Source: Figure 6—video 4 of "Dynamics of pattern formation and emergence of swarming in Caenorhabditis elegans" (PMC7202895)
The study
The authors film C. elegans on agar plates with different bacterial lawns, at different worm densities and oxygen levels, and combine this with a mathematical model to ask how oxygen sensing, bacteria and crowding relate to the worms' collective behaviour.

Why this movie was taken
It belongs to a set that looks closely at the bacteria around one crawling worm, on an E. coli OP50 lawn and on a biofilm of the pathogen Pseudomonas aeruginosa PA14. This one is filmed at the edge of the PA14 biofilm; a companion movie is filmed at its centre. Single greyscale panel. The bacteria are taken to be GFP-labelled, as in the companion movie (this caption does not repeat it), so brighter grey should mean more bacterial signal. The worm strain is not stated for this movie. No clock or scale bar is visible in the first and last frames, and the frame interval and scale are not given; about 110 of the 149 frames are distinct, so some are repeats.

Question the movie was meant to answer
How, if at all, does the distribution of bacteria around a worm change as it moves at the edge of the biofilm?

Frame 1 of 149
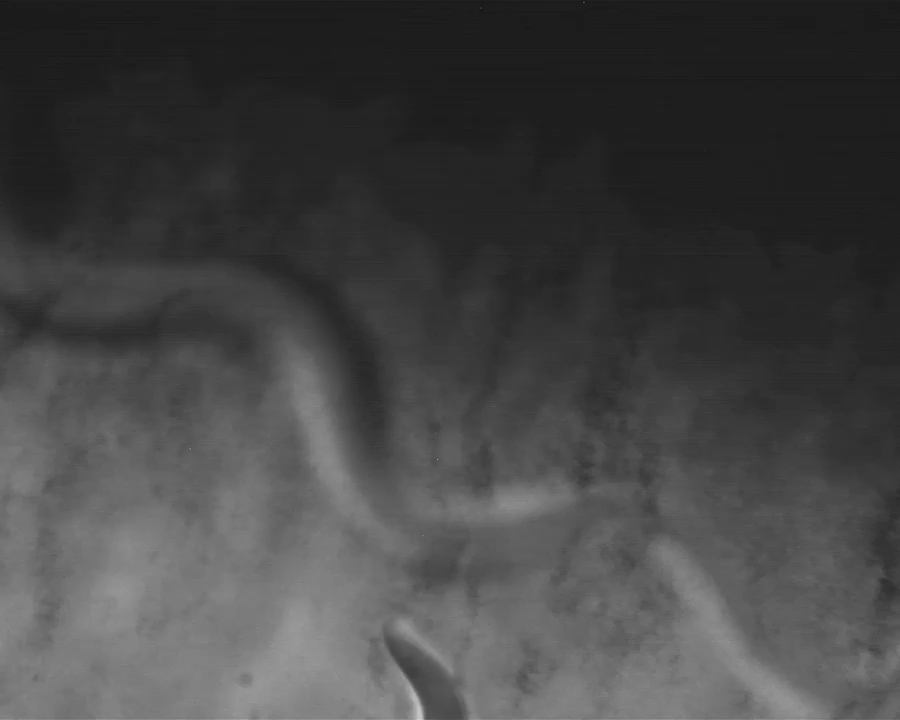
The system is a nematode moving through its food, which is also a pathogen. *C. elegans* crawls on its side by sending dorsoventral bends along the body, pressed to the agar by the surface tension of a thin water film, while its pharynx pumps in bacteria. PA14 is known to bind its cells together with a secreted matrix, so a passing worm might plough the biofilm aside, drag it along or leave it largely in place. Bacterial respiration also lowers local oxygen, which worms sense and follow, so moving bacteria could change the worm's chemical surroundings as well as its food. The movie tests whether bacteria redistribute around a moving worm; oxygen itself is not imaged.

At the start, the biofilm is already uneven: bacterial signal is strong and patchy in its interior, then thins through ragged, streaky fringes to nearly bare agar. A tapered worm end, head or tail undetermined, lies within the dense zone, its body darker than the surrounding bacteria and bordered by a thin bright rim. The rim could be bacteria gathered in the meniscus, or light refracted at the cuticle. The broad, blurred sinuous bands nearby are probably grooves and ridges left by earlier crawling, although an out-of-focus worm is possible. One frame cannot show movement.

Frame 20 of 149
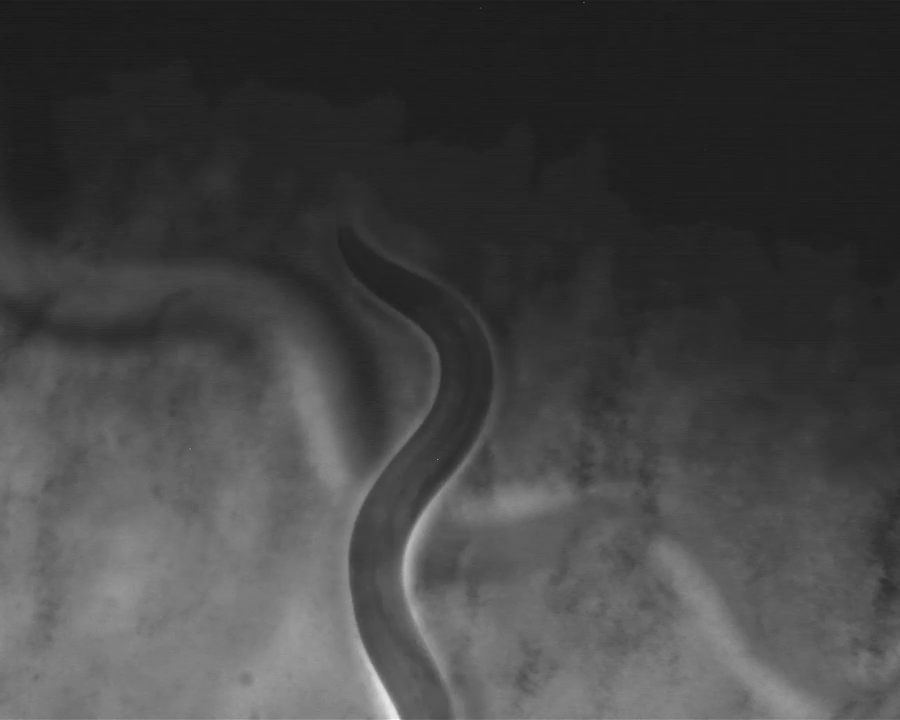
The worm crawls forward from the dense biofilm into its thin fringe, almost certainly head first: the leading tip swings from side to side while the body behind follows its path. It advances quickly at first, then slows as the head sweeps and bends sharply before extending again. In *C. elegans*, such head movements sample the surroundings and help steer. Behind the head, the body bend stays nearly fixed relative to the biofilm, as expected when body waves push against the groove and film with little slip.

The bacterial patches beside the worm barely change, and no dense front builds ahead of it, so the matrix probably holds most cells in place. The bright rim is strongest inside the body's curves within dense biofilm and fades toward the fringe, which favours bacteria in the meniscus, though refraction could contribute. The older sinuous bands remain fixed as the worm crosses them, strengthening the case for tracks rather than another worm.

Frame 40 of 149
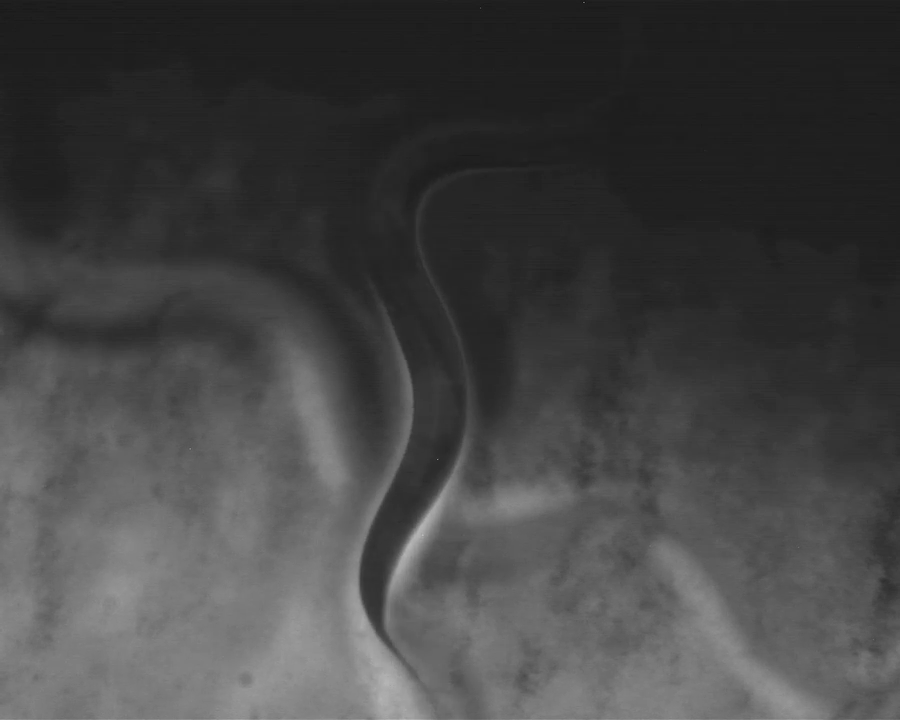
The worm drives itself out of the dense biofilm, with its head swinging away from its first heading into a sharp turn roughly along the ragged margin, and the body following through that bend. The tip is now hard to resolve against nearly bare agar. A long, whip-like tail comes last, confirming head-first crawling. Such a turn could keep a worm near food by comparing bacterial, odour or oxygen cues, but one turn cannot separate that from ordinary steering.

The bacteria now show a local response. As the tapering tail slides past, bright signal closes in along its narrowing flanks and remains in the path just vacated. This supports bacteria held in the meniscus, probably drawn together as the water film collapses behind the worm; light refracted at the cuticle alone would not persist there.

Farther forward, the body slips sideways by up to about half its width and leaves a darker strip on the outer side of its bend. The fringe that the head swept on the other side darkens too. Each place loses more than half of its signal above bare agar, so cells have probably been carried or drawn off. The end of the older ridge beside the body is trimmed as well. Patches away from the body stay fixed, so redistribution appears confined to the track and the ground the head sweeps.

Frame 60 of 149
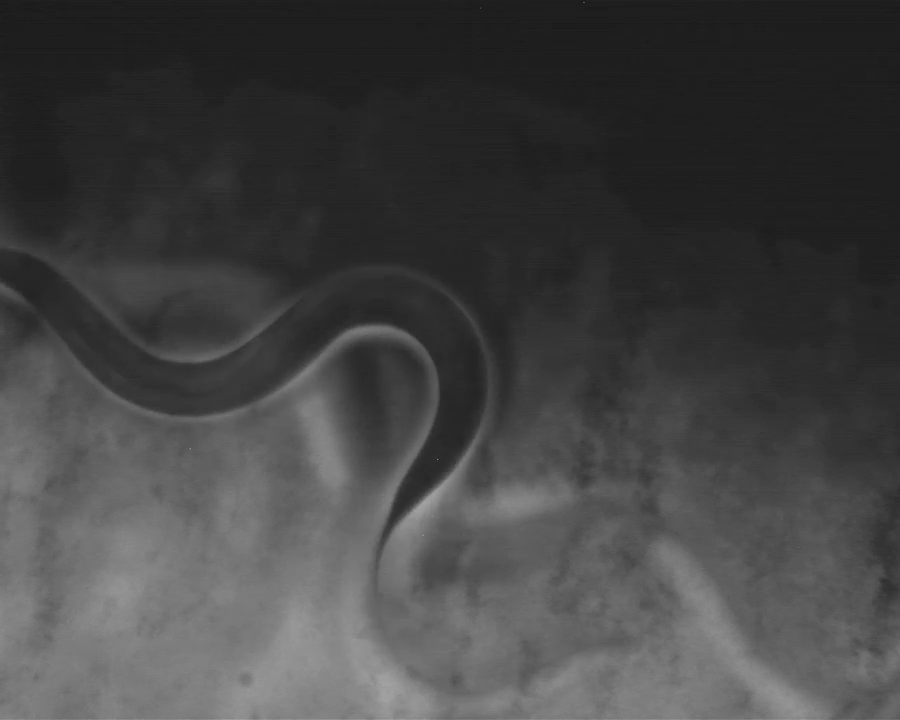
The worm abandons its exit: it reverses tail-first into the dense biofilm, then folds its head through a deep bend and crawls forward on a new heading along the margin. The anterior retracts from the fringe as the tail pushes into unbroken biofilm; then the head curls into the dense zone, bends outward again and leads out of the field along the margin. In other work, the reversal interneuron AVA governs such backing (PMC5965667), and a sharp turn often follows. The trigger here could be lost food contact or a rise in oxygen, but spontaneous reversals also occur and no cue is measured.

Bacteria respond along the body again, and the worm also rewrites an older track. The head cuts straight across the older curved ridge, whose bend loses its signal and now ends bluntly beside the body, so that ridge is material a worm can displace. As the tail withdraws from its reversal path, a narrow, curved bright line remains where none existed before, so the meniscus probably gathers cells and leaves them behind. Where the anterior had lain on nearly bare agar, a faint smear stays after it retracts, so the worm has probably carried some cells or fluid outward past the fringe.

Patches away from the path stay fixed.

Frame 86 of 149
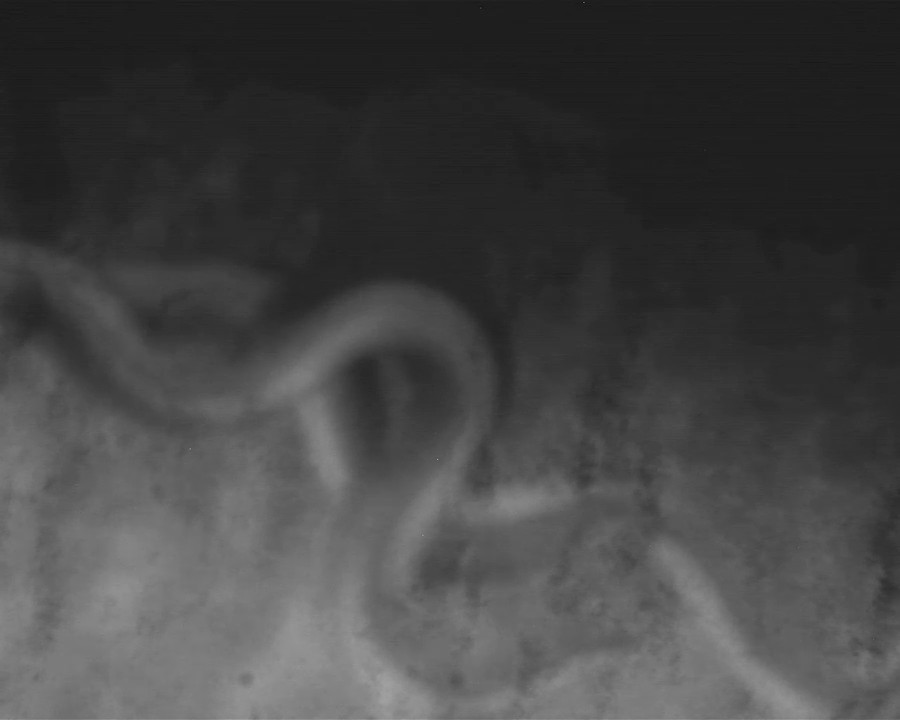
The worm crawls out of view, with the tail threading nearly the same curves the midbody held, so one sinuous path carries the whole animal. Behind the tail, bright bacterial signal closes in from both flanks and merges into a single band about as wide as the body. This extends the narrow line seen earlier to the whole path.

The band outshines the adjacent fringe and has darker strips beside it. Compared with the ground before the worm came, signal gained in the loop and signal lost beside it nearly cancel, as expected if cells were shifted sideways rather than uncovered; light bent by the curved surface could still contribute. The ridge is most conspicuous where it fills an older dark groove, more than doubling the signal there, while in dense biofilm it ends only slightly brighter than the starting lawn. As the body leaves, the two sides of its meniscus probably collapse together, piling cells and fluid into a ridge.

After the worm has gone, the band barely changes, so the rim's bacteria do not all leave with it. The older curved ridge is left as two separate pieces with the new track running between them, so each pass partly overwrites the last. The new band closely resembles those pieces, making crawling tracks their likeliest origin. More distant patches remain in place.

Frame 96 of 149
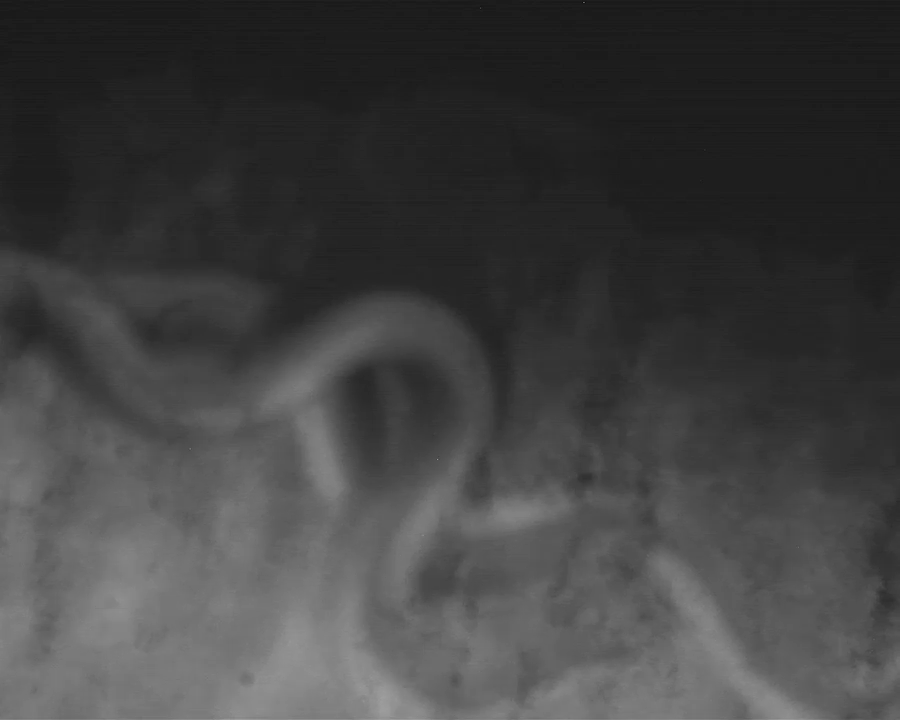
With the worm gone, the bacteria hold the arrangement it left. The looping ridge keeps its width and stays twice as bright as the darker strip outside the bend, the strips do not refill, and the shorter bright bands keep their distinct ends. The whole field shifts slightly as one, track and distant patches together, so the stage or camera moved rather than the biofilm flowing.

This stillness shows that the track does not need the worm's body to maintain it, which rules out light refracted at the cuticle as its cause. A freely fluid film should level out under surface tension, and freely swimming cells should blur the boundaries. Neither is visible. Secreted matrix could hold the bacteria in place, but so could a film too thin or viscous to flow at this speed, and the unknown frame interval leaves slow relaxation or regrowth possible. The worm's effect at this edge therefore looks local but lasting, at least over this interval.

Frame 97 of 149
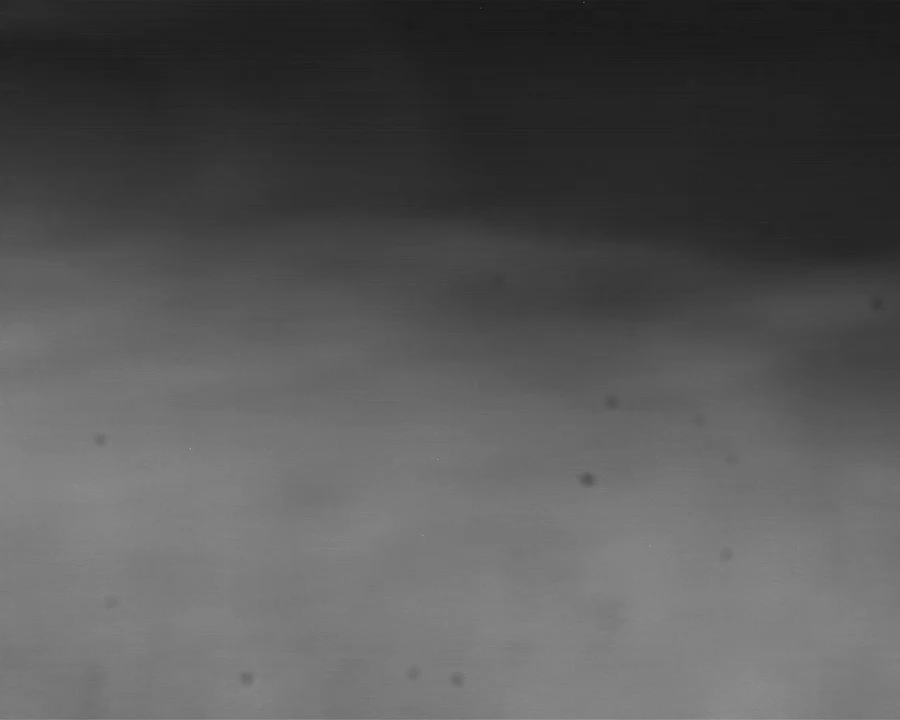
The bacteria have probably not changed in this one-frame step. The looping ridge, the darker strips and the ragged fringe all vanish together, leaving smooth streaks that run roughly along the biofilm margin. No swimming, levelling or growth of the cells would erase fine structure across the whole field at once. The plate is almost certainly being moved during the exposure, probably to find the worm again. The small dark spots stay sharp, and at least two sit just where they did before the jump, so they are specks in the optics rather than eggs or bacterial clumps.

The broad gradient from dense biofilm to nearly bare agar survives because the plate moves roughly parallel to the margin. The small whole-field shift in the last note fits the start of this move.

Observation of this track therefore ends here: the evidence that its ridge persists covers only the time since the worm left, and its later fate is unknown.

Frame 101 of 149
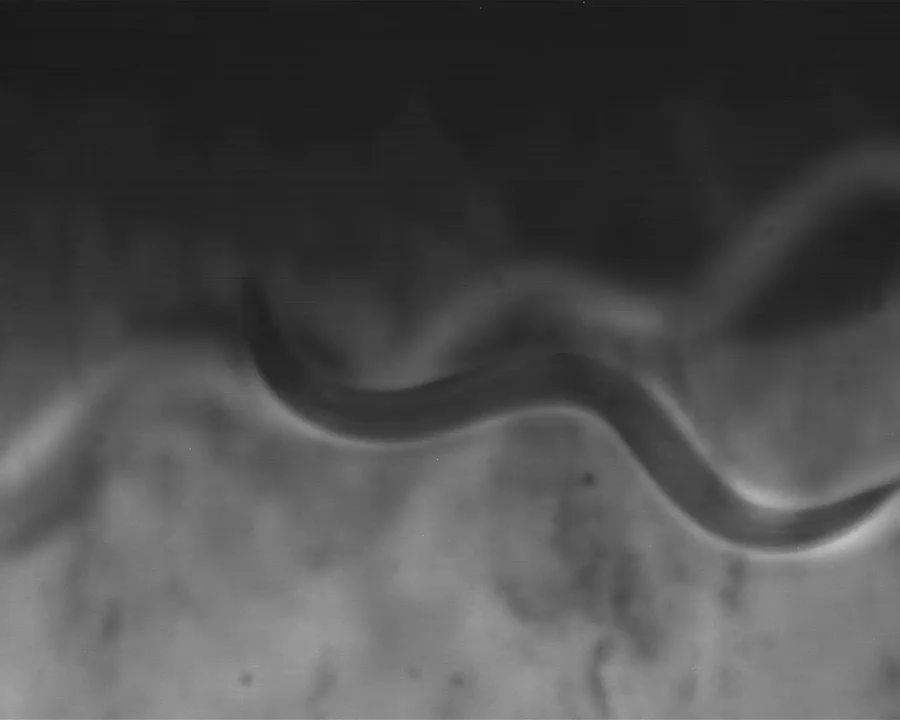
A worm, almost certainly the same animal followed by moving the plate, is crawling along the biofilm margin, still neither deep in the food nor off it. The thread-like tail trails in dense biofilm while the head reaches into the thin fringe, the posture expected if body bends keep carrying it across the edge. Body and bacterial patches move together as the view settles, so little crawling can be claimed yet.

The bacterial rim refines the earlier note that it is strongest inside bends. It is bright on both flanks of the tail, but along the anterior it lies on the biofilm-facing side, even where that is the outside of a bend, and is nearly absent toward bare agar. Local bacterial supply therefore probably matters as much as curvature to what the meniscus gathers.

Older sinuous ridges run nearby, with dark pockets on their biofilm side. They are probably tracks where cells were pushed or drawn aside, though their making was not seen.

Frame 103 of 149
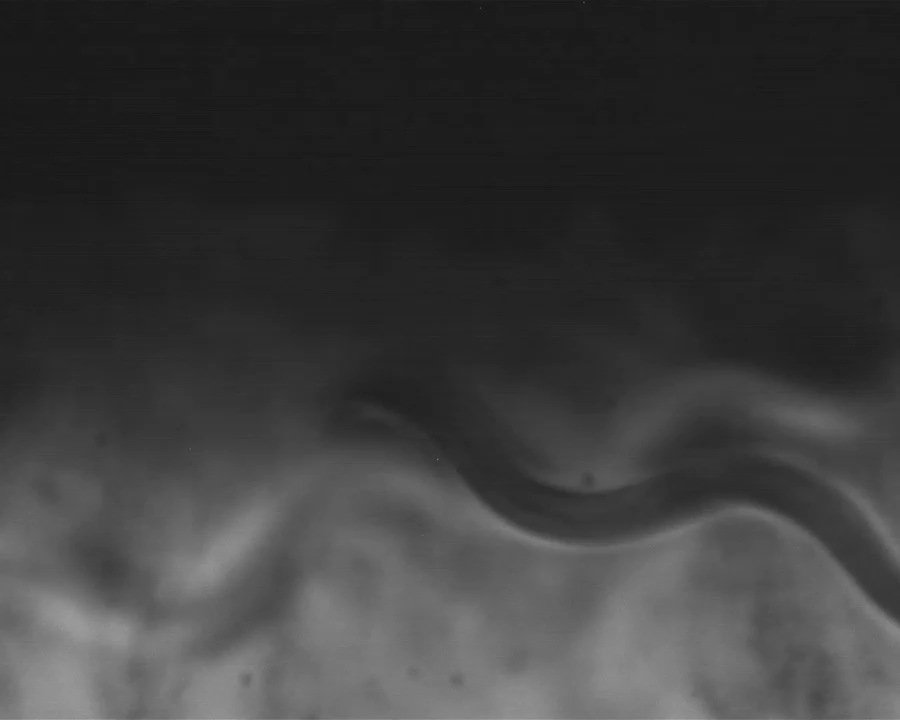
The worm crawls head first and turns its outward reach back along the margin. In the last view its head pointed into the thin fringe; relative to the biofilm it has now advanced by about two body widths and curls over toward the food again. The plate was moved once more, carrying worm and bacteria together, but the midbody bends stay almost exactly where they were against the neighbouring ridge. This again shows little slip: new curvature begins at the head while the body behind keeps to its path.

The head now lies over a dark strip beside an older curved ridge and runs roughly parallel to it. That strip was dark before the head arrived, so this pass did not clear it. The groove may guide the worm, or both paths may simply follow the edge of the food.

The bacterial rim stays thin and mostly on the biofilm-facing flank, supporting local supply as a limit. The older ridge next to the body is not visibly reshaped.

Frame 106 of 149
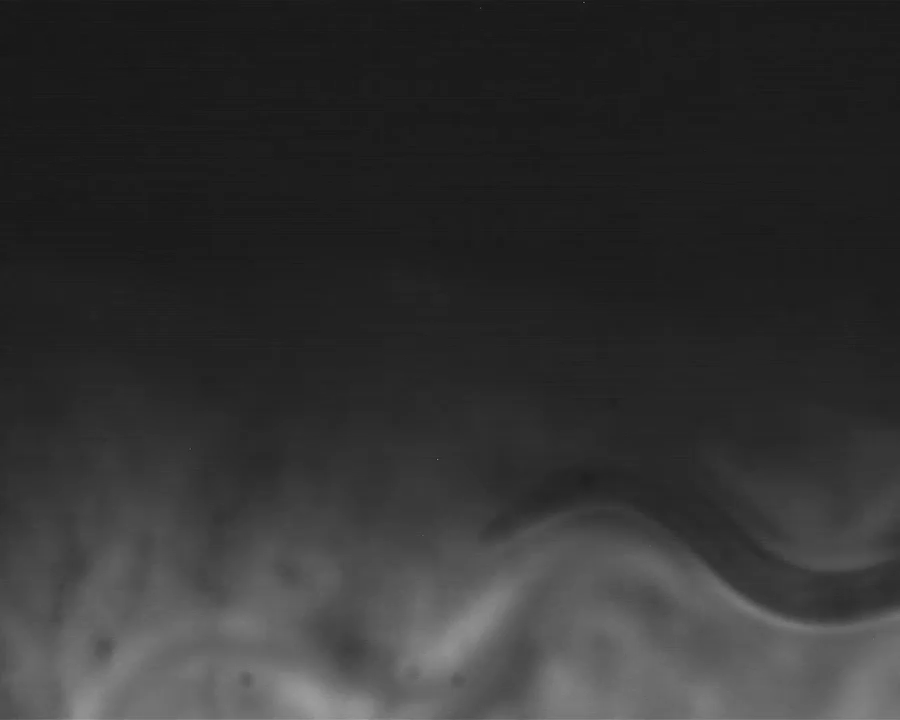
The worm keeps feeding curvature back from its head and turns its path toward the food. After allowing for another plate movement, the head has advanced about two more body widths and the tip now points down into the biofilm. The anterior has become a smooth bend arching over the edge of the dense zone, through the place the head occupied before. The trough behind it stays fixed against the same bacterial patches, again showing little slip.

This new bend runs closely beside the older curved ridge and repeats its shape. That strengthens the idea that the groove guides the worm, although ordinary edge-following could give the same path.

The meniscus gathers a thin bacterial rim under the new bend. A fainter rim lies on the agar-facing flank inside the trough, so curvature probably still contributes alongside local supply. The bright ridge ahead is unchanged and not yet touched. Another curved band comes into view beyond it, probably an older track too, since this pass has not reached it.

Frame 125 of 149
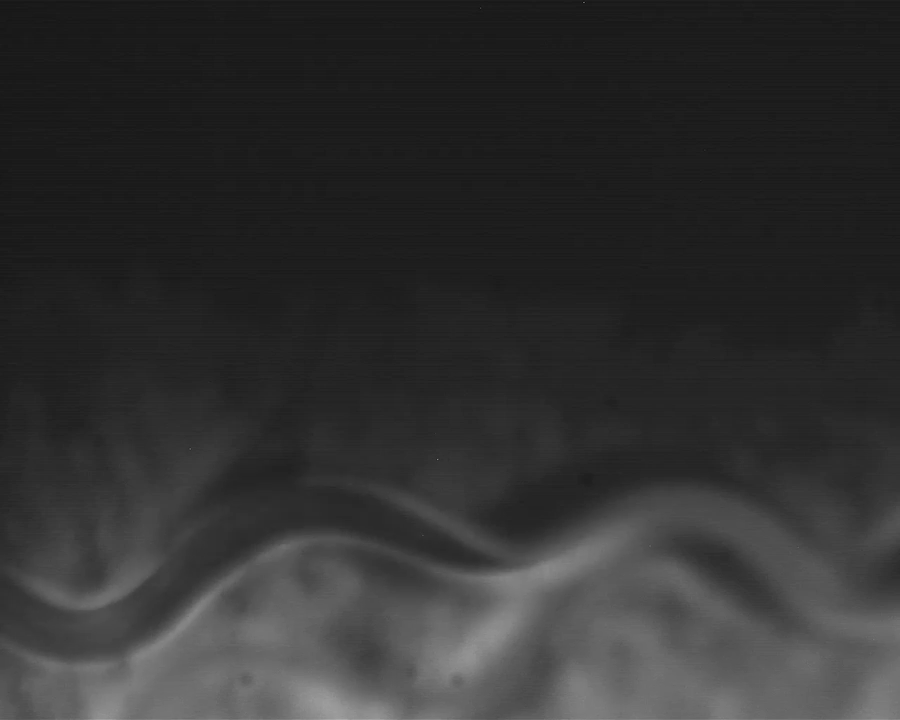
The worm crawls along the margin and, with the plate nearly still, makes a track from start to finish. Its head reaches into the fringe, turns back into denser biofilm and leaves the field. The body and tail follow nearly the same sinuous path, but the bends slide rearward by about three quarters of a body width while the head advances by about five, so some of each stroke is lost to slip. That outward swing of the head departs from the older ridge, so groove guidance is not needed here, and edge-following explains the path at least as well.

Bacteria gather while the body slides past: the biofilm-facing rim brightens, and a weaker rim forms toward the agar. As the tail tapers, the rims close behind it into a band about as wide as the body. Dark strips open beside the band, some on the biofilm side where bacterial signal was present before, which favours cells being drawn or pushed aside over simple uncovering. The narrowing meniscus probably pulls in cells and fluid, though fluid thickness may add brightness.

This reproduces the earlier track and supports the same origin for the older ridges with dark pockets. Patches farther away keep their pattern.

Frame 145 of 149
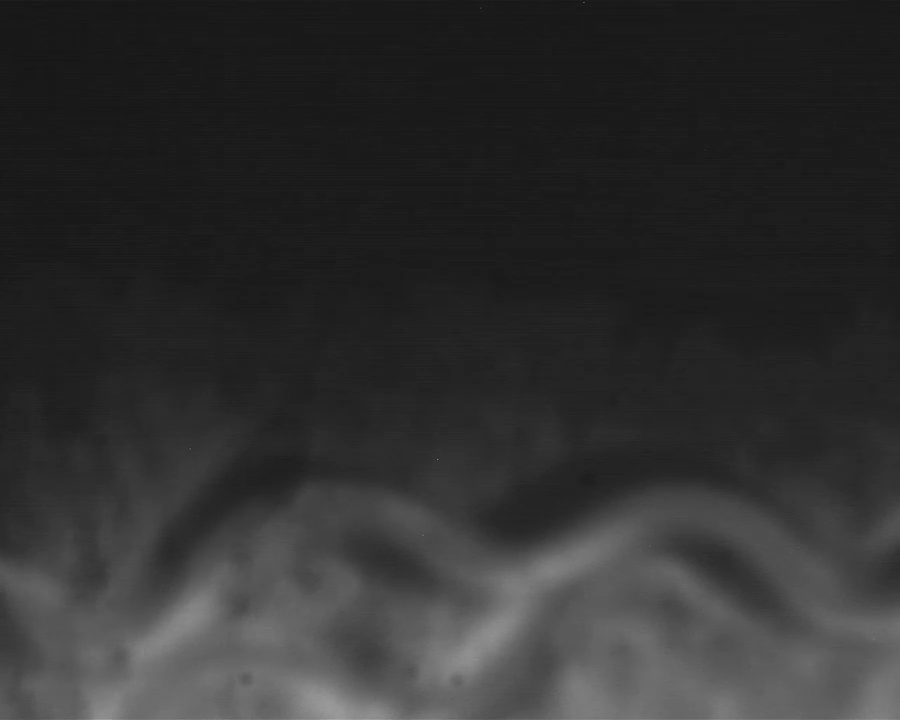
The worm completes its pass along the margin and leaves, and its tapering tail turns the rest of the track into a fixed bacterial relief. As the tail slides through the last bend, its rims merge: signal spreads from the biofilm side into the vacated path, a short ridge brightens where the path dips toward the food, and a dark strip widens on the agar-facing side of the slope before it. Compared with the ground before the worm came, the ridge gains about a third and the strip loses over a third of its signal, and over this part of the track gain and loss nearly cancel, so cells appear moved rather than added.

The dark pockets follow a rule. On successive slopes they alternate between the agar and biofilm sides, but each lies on the side facing the worm's travel. Body waves push rearward against the film to drive the animal forward, so the rearward slip seen during this pass probably carries each slope of the body away from that side and presses cells together on the other. Uneven closing of the meniscus could contribute.

Once the tail is gone, ridges and pockets barely change and distant patches stay put, so the displaced bacteria do not flow back freely.

